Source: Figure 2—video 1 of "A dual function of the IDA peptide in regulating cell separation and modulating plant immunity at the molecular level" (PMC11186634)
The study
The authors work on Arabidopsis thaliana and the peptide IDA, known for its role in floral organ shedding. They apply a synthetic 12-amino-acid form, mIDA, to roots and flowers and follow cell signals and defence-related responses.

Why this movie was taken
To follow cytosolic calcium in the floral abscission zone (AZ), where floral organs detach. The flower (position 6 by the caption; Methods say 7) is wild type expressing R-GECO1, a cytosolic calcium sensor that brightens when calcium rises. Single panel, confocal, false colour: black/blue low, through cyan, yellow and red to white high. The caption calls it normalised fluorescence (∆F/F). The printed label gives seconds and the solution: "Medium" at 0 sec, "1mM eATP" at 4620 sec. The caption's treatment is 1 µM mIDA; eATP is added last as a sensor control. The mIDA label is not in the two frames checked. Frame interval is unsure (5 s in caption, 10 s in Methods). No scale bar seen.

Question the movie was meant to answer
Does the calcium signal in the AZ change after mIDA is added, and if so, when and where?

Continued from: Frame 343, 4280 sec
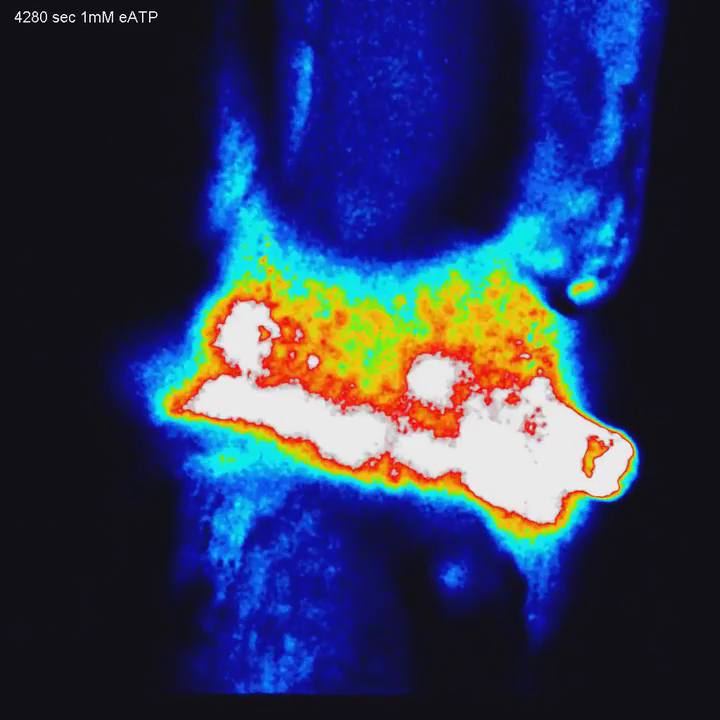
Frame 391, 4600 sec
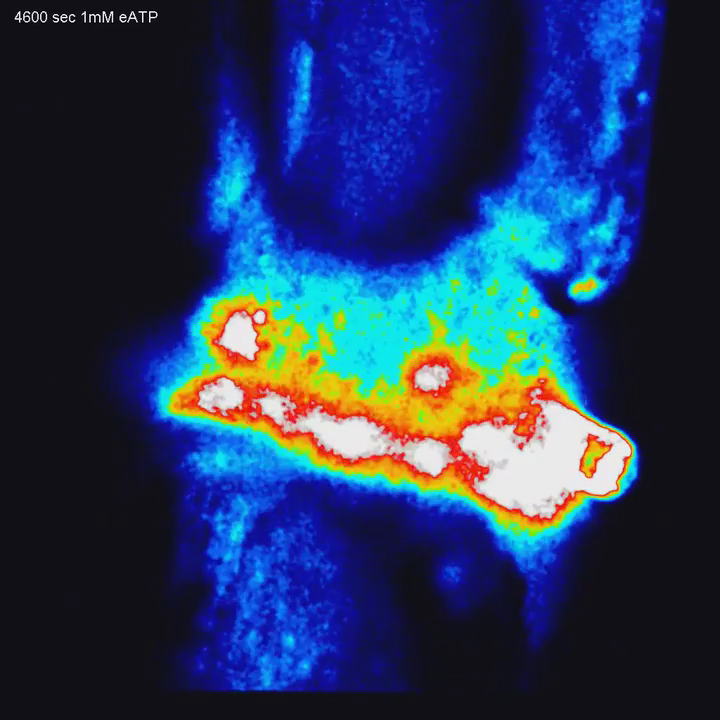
The receptacle clears most of its eATP-triggered calcium, while the pistil and pedicel give late, weak responses. R-GECO1 falls fastest across the upper receptacle until about 4440 sec, then more slowly, as pumps and exchangers probably restore low cytosolic calcium. The saturated lower-edge band breaks up into separate hot spots, and the central and filament-base cores shrink. This return of the older pattern supports lasting local differences in sensor or resting calcium. The flank projection is slowest: its dimmer core reopens slightly, but most of it stays saturated.

The faint pistil patch was a real response: it strengthens by about 4350 sec, then spreads upward as its lower end fades. The same order followed mIDA, but here the signal is weaker and climbs from lower to middle pistil about four times more slowly. A shared relay route is plausible, although the relay is less vigorous this time.

A faint rise also passes down the pedicel, from its upper part at about 4310-4350 sec to its lower part by 4520-4600 sec. It moves away from the receptacle and remains after allowing for tissue drift, so calcium is probably spreading in both directions along the flower axis.

At the slender organ's junction with the shoulder, a small patch rises by 4380 sec and later fades, although shifting outlines there could contribute.

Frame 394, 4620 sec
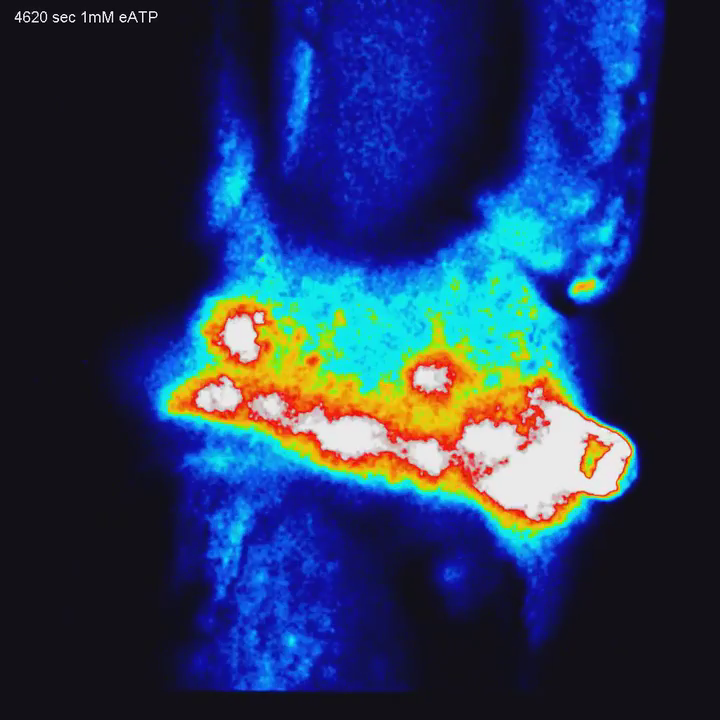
The receptacle and AZ do not visibly change over these last 20 s. R-GECO1 differs only by flicker, with parts of the lower-edge band, central and filament-base hot spots and flank projection still saturated, so eATP recovery has slowed and remains incomplete here. The late responses also linger: the middle and upper pistil and the lower pedicel stay slightly above their levels before eATP, while the lower pistil has dimmed.

Across the movie, receptacle and AZ cells do raise calcium after mIDA is labelled: small local rises first, then a wave from about 1420-1450 sec that spreads into the pistil and other attached organs and largely clears by 1980 sec. The later eATP wave shows that cells and sensor remained responsive. Both waves reach the pistil late and move up it, which suggests that tissue relay, rather than the ligand, probably shapes part of the pattern. The lower edge separates the two: it barely rises under mIDA and saturates under eATP.

In the paper's companion movie, a flower given the inactive peptide IDAΔN69 shows no wave until ATP, which makes the act of adding solution an unlikely cause. One flower of each cannot show that HAE/HSL2 is required; receptor mutants would test this. No organ is seen to shed, so the link to abscission remains inferred.

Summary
Abscission zone (AZ) cells lie at the bases of floral organs on the receptacle. In other work, IDA binds HAE/HSL2 there and leads to wall loosening; this movie tests calcium as an early step. In medium (0-590 sec), R-GECO1 signal is already strongest in the receptacle and flank projection and drifts gently down. Under mIDA, labelled from 1190 sec, small patches rise by 1390 sec. A wave then starts on the shoulder at 1420-1450 sec, with a probable second site at the opposite filament base by 1490 sec, and fills the upper and middle receptacle by 1580 sec; the lower edge barely rises. Weaker waves pass out along the filament stalk, the pistil and the slender organ, and most receptacle and pistil signal clears by 1980 sec, probably through pumps and exchangers. The receptacle then slowly regains signal, with brief local flashes beside the projection (2230 sec) and in the lower pedicel (2520 sec). eATP, labelled from 3990 sec, triggers a wave from 4120 sec that also saturates the lower edge, near its peak at 4190 sec, followed by weak, slow rises up the pistil and down the pedicel. Recovery is incomplete at 4620 sec.

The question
Yes, in this flower. Calcium rises in the receptacle and AZ region after mIDA: R-GECO1 is near baseline at 1390 sec, high across most of the receptacle at 1580 sec, and falling by 1780 sec. The wave starts on the shoulder and around the filament base, about 230-260 s after mIDA is first labelled. The clock steps (590 to 1190 sec, 2580 to 3990 sec) are probably labelling offsets, because the tissue runs on unchanged across them. The eATP wave confirms that cells and sensor still respond. In the paper's companion movie, a flower given inactive IDAΔN69 shows no wave before ATP, so adding solution is an unlikely cause. Without receptor mutants the movie cannot show that HAE/HSL2 is needed, and the view does not resolve which cells belong to the AZ. Saturation hides true peaks.

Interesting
1. The response leaves the receptacle along attached organs, always outward: up the filament stalk (peak about 1630 sec), pistil (about 1610 to 1730 sec) and slender organ (about 1600 to 1860 sec) after mIDA, and up the pistil and down the pedicel after eATP (about 4310-4600 sec). This suggests relay between cells. Confidence is moderate, because uneven entry could also stagger it. Local mIDA application, or cutting between receptacle and pistil, would test this.

2. The lower-edge cells barely rise in the mIDA wave but saturate under eATP, so they can raise calcium yet are not recruited by mIDA. They may have fewer receptors or lie outside the relay path. Confidence is high for the difference, low on the cause; their bright resting signal and the order of treatments could contribute. HAE or HSL2 reporters with a ratiometric sensor, and eATP given first, would separate these.

3. After the mIDA wave the receptacle slowly regains signal and two patches flash briefly without starting a wave, perhaps from continued calcium entry under mIDA. The IDAΔN69 flower instead drifts down over its whole treatment. Confidence is low, since focus drift or spontaneous spikes could contribute. Z-stacks, mIDA washout, calcium-channel blockers and *hae hsl2* flowers would test it.

